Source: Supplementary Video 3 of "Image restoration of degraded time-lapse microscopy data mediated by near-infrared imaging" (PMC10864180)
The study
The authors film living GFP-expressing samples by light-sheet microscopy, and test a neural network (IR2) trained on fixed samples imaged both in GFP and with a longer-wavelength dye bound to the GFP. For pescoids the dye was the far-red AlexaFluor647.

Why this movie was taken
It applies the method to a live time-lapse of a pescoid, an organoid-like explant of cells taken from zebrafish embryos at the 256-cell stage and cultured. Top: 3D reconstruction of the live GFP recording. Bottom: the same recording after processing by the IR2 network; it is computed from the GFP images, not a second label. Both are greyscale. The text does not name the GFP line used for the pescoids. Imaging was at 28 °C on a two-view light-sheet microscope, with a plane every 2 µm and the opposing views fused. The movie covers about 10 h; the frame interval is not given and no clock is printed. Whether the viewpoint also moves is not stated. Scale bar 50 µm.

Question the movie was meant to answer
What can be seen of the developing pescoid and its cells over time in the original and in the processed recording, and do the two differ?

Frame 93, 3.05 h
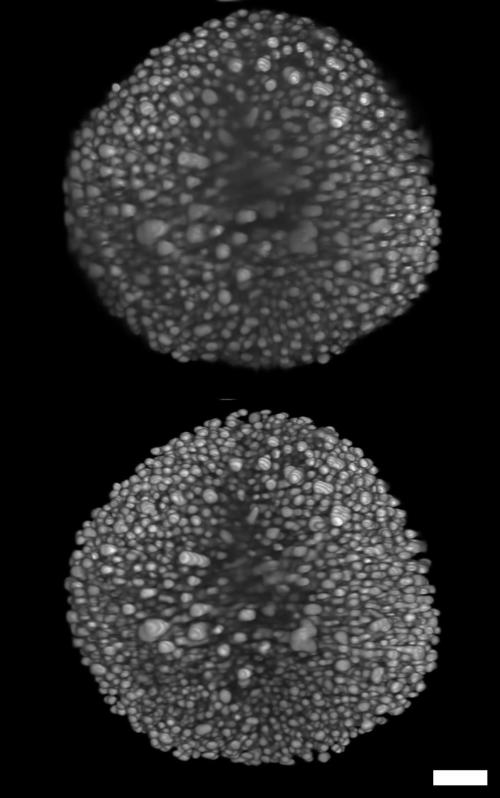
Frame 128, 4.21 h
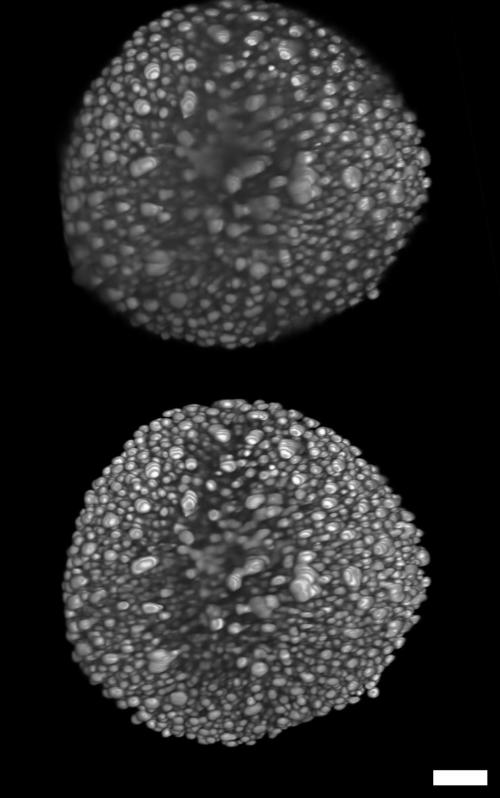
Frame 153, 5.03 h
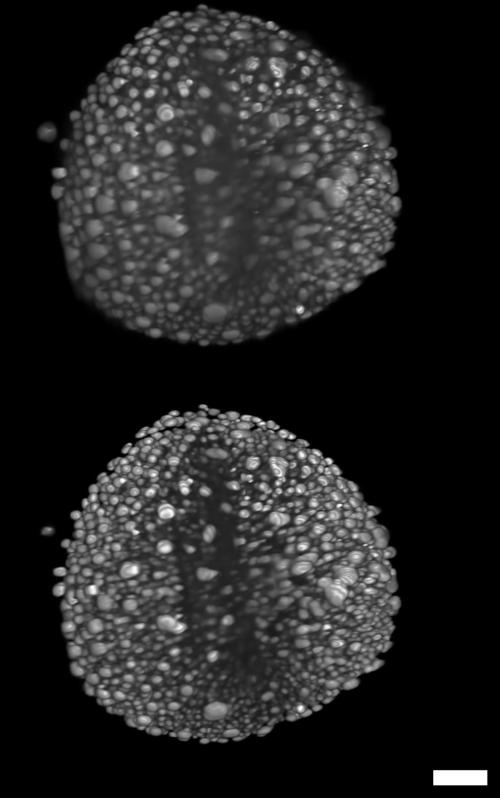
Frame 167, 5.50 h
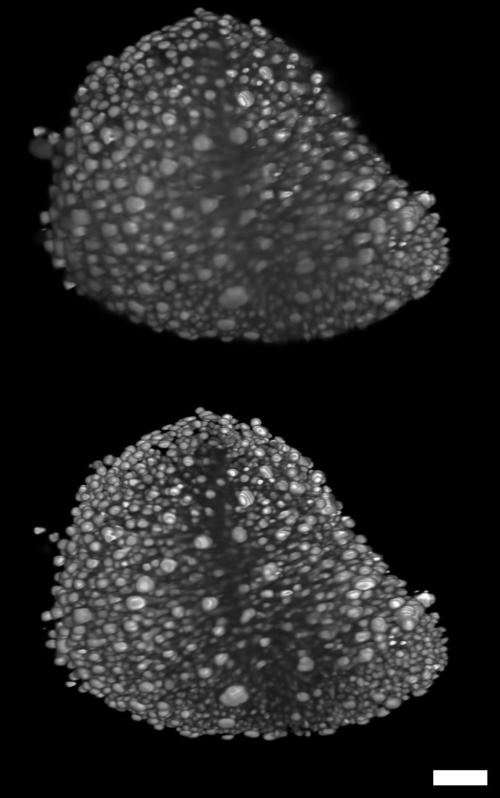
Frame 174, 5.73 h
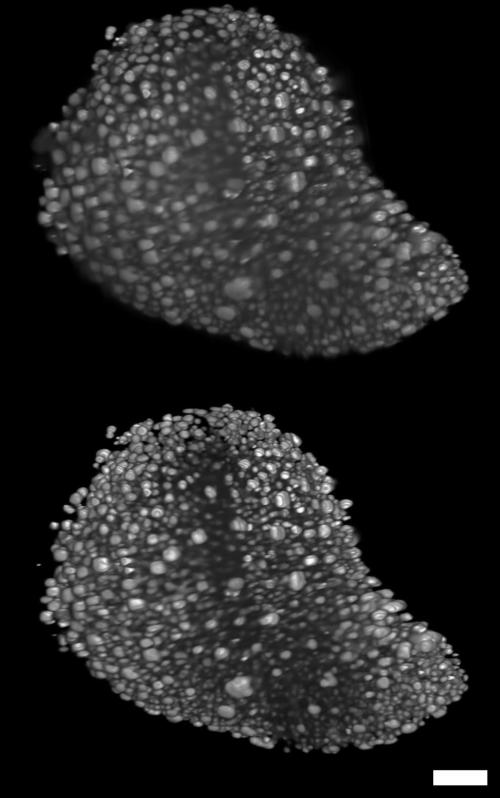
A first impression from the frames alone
The lobe emerges beside a cluster of giant ovals that began at the rim of the hollow. Frames: the lobed body at the hollow's edge (3.05 h) becomes a column (about 4.0-4.3 h), then a V of several overlapping ovals (5.03 h). It then lies on the shoulder where the first bulge appears (5.40-5.50 h) and seems to stay there at 5.70-5.73 h, next to the field of small crowded ovals. So one traceable landmark links the hollow to the lobe. Established: in blastoderm explants Nodal signalling can start beside the wound site, and yolk-syncytial nuclei in embryos are unusually large and signal to the margin. Inference: cells cut open to the yolk at the 256-cell stage might heal into a multinucleate, syncytium-like patch that sits beside, or helps position, the extending pole. Flattened covering cells bunched by the healing wound, or chance overlap, are plainer readings. One explant cannot show causation.

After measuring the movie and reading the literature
Giant nuclei ride beside a fish explant's lobe
In one cultured zebrafish explant a clump of unusually large nuclei can be followed for hours to the shoulder of the growing lobe, but giant nuclei are no commoner near the lobe tip than chance predicts, they all drift together, and the dark "hollow" where the clump began cannot be told apart from an imaging effect.

The tests that would show cause cannot be run on this movie: it has no membrane, DNA or yolk-syncytial marker, no marked cut and no second live explant. The one spatial test that can be run came out against a special link.

A pescoid rounds up after being cut from the yolk and later pushes out a lobe. The first reader followed a clump of giant ovals from a "hollow" to that lobe. The clump is real: it is in raw GFP, about 30 um across, and the largest body on the visible face in 4 of 12 frames measured. It was tracked from frame 62 to 170 and lies about 55 um from the lobe tip in frames 156-170. After that it fades, and the video jumps at frame 177.

But giants are not special to the lobe. Of 14-19 large bodies in the processed panel, 0-3 lie within 75 um of the tip, no more than shuffled labels give; the GFP panel, with 18-34, agrees. None of 16 tests reached p<0.05, the closest being 0.059, and the giants are not clustered. These tests have low power. Four well-tracked giants elsewhere moved the same way as the clump, one further track is doubtful and one was discarded.

The hollow is a poor landmark. The viewpoint turns until about frame 102, shown by a particle that is still in Fig. 5a but sweeps through the video and by the absence of repeated frames before 103. The explant then rolls. In frames 136-176 the dark feature is a band near mid-stack, tilted like the stack face, with nuclei streaming across it. Loss of signal with depth, seen in Supplementary Fig. 11, or view fusion would fit. Whether the earlier round hollow is optical or a true dent is undecided.

The simplest account is an incidental landmark: scattered giant nuclei, one group of which was carried to the shoulder. Their identity, covering-layer cells or failed divisions, is inference.

Similar explants showed no clearly recognisable syncytium (PMC7190352), and five of eight pescoids elongated without sox32-positive cells (PMC7416079). Large multinucleate covering cells are known from mutants (PMC8034978). The source paper, in the passages and the two pescoid figures examined, does not mention giant nuclei.

What remains is a description of one clump in one explant. A role in placing the lobe is untested and about 2% likely.

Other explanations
(1) YSL-like syncytial patch: identity about 8%, positioning the lobe about 2%. FOR: size, lobed look; Nodal activity near the wound and sporadic YSL-marker groups in explants. AGAINST: no clearly recognisable syncytium in such explants; 5 of 8 pescoids elongated without sox32-positive cells (sox32 also marks endoderm); giants scattered, not one patch. Needed tests that cannot be run here: YSL markers, membranes, DNA content, marked cut, ablation, more explants. (2) Clump bunched by a healing wound: about 10%; the cut is unmarked and the hollow cannot stand for it. (3) Overlap of ordinary nuclei in projection or axial blur: may explain part of the lobed outline (z stripes), not its persistence over frames 62-170. (4) 'Emergence' is only the roll showing an existing lobe: contributes (visible area 99.6k to 87k px by frame 149, then rises), but solidity falls 0.978 to 0.939, the tip advances 401 to 455 px by 170 and the tissue later reaches the stack edge, so extension is likely too. (5) IR2 invention: rejected for this clump, which is in GFP.

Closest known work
Nearest: PMC7190352 (opened, passages; figures not seen): 256-cell explants become pear-shaped, Nodal activity starts near the wound site, YSL markers are absent or sporadic, no clear syncytium. Same preparation and lobe; what is left as new is only the descriptive track of one giant-nucleus clump in one explant. PMC7416079 (opened, passages): original pescoids; a Nodal pole is needed for elongation; sox32 band in 3 of 8, elongation without it in 5 of 8. PMC10911127 (opened, passages): extension by mesendoderm convergence and extension. PMC8078105 (opened, passages): Astyanax pescoids; says YSL does not form properly in zebrafish explants and is not needed. PMC8034978 (opened, passages): large bi- and multinucleate EVL cells after failed abscission in rab25 mutant embryos; possible analogue, different setting. None of the passages read reports a giant-nucleus landmark.

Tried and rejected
Enrichment of giants near the tip and clustering among giants: not found, 16 panel-frame tests; low power. First tracker, small window: cluster score 0.28 at 157 and poor scores for other giants, so repeated with larger window and closed loops; C rejected, E doubtful. Darkest-column measure of the band: unstable in GFP, mostly steady in IR2. Band tilt before 105 and after 180: noisy, not used. First giant counts (16-29) included the outline edge; replaced by 14-19 in IR2. GFP gives more, 18-34, so counts depend on the panel. Duplicates and jumps at 121, 157, 177. Searches for giant or polyploid nuclei in explants: no direct match in open papers.

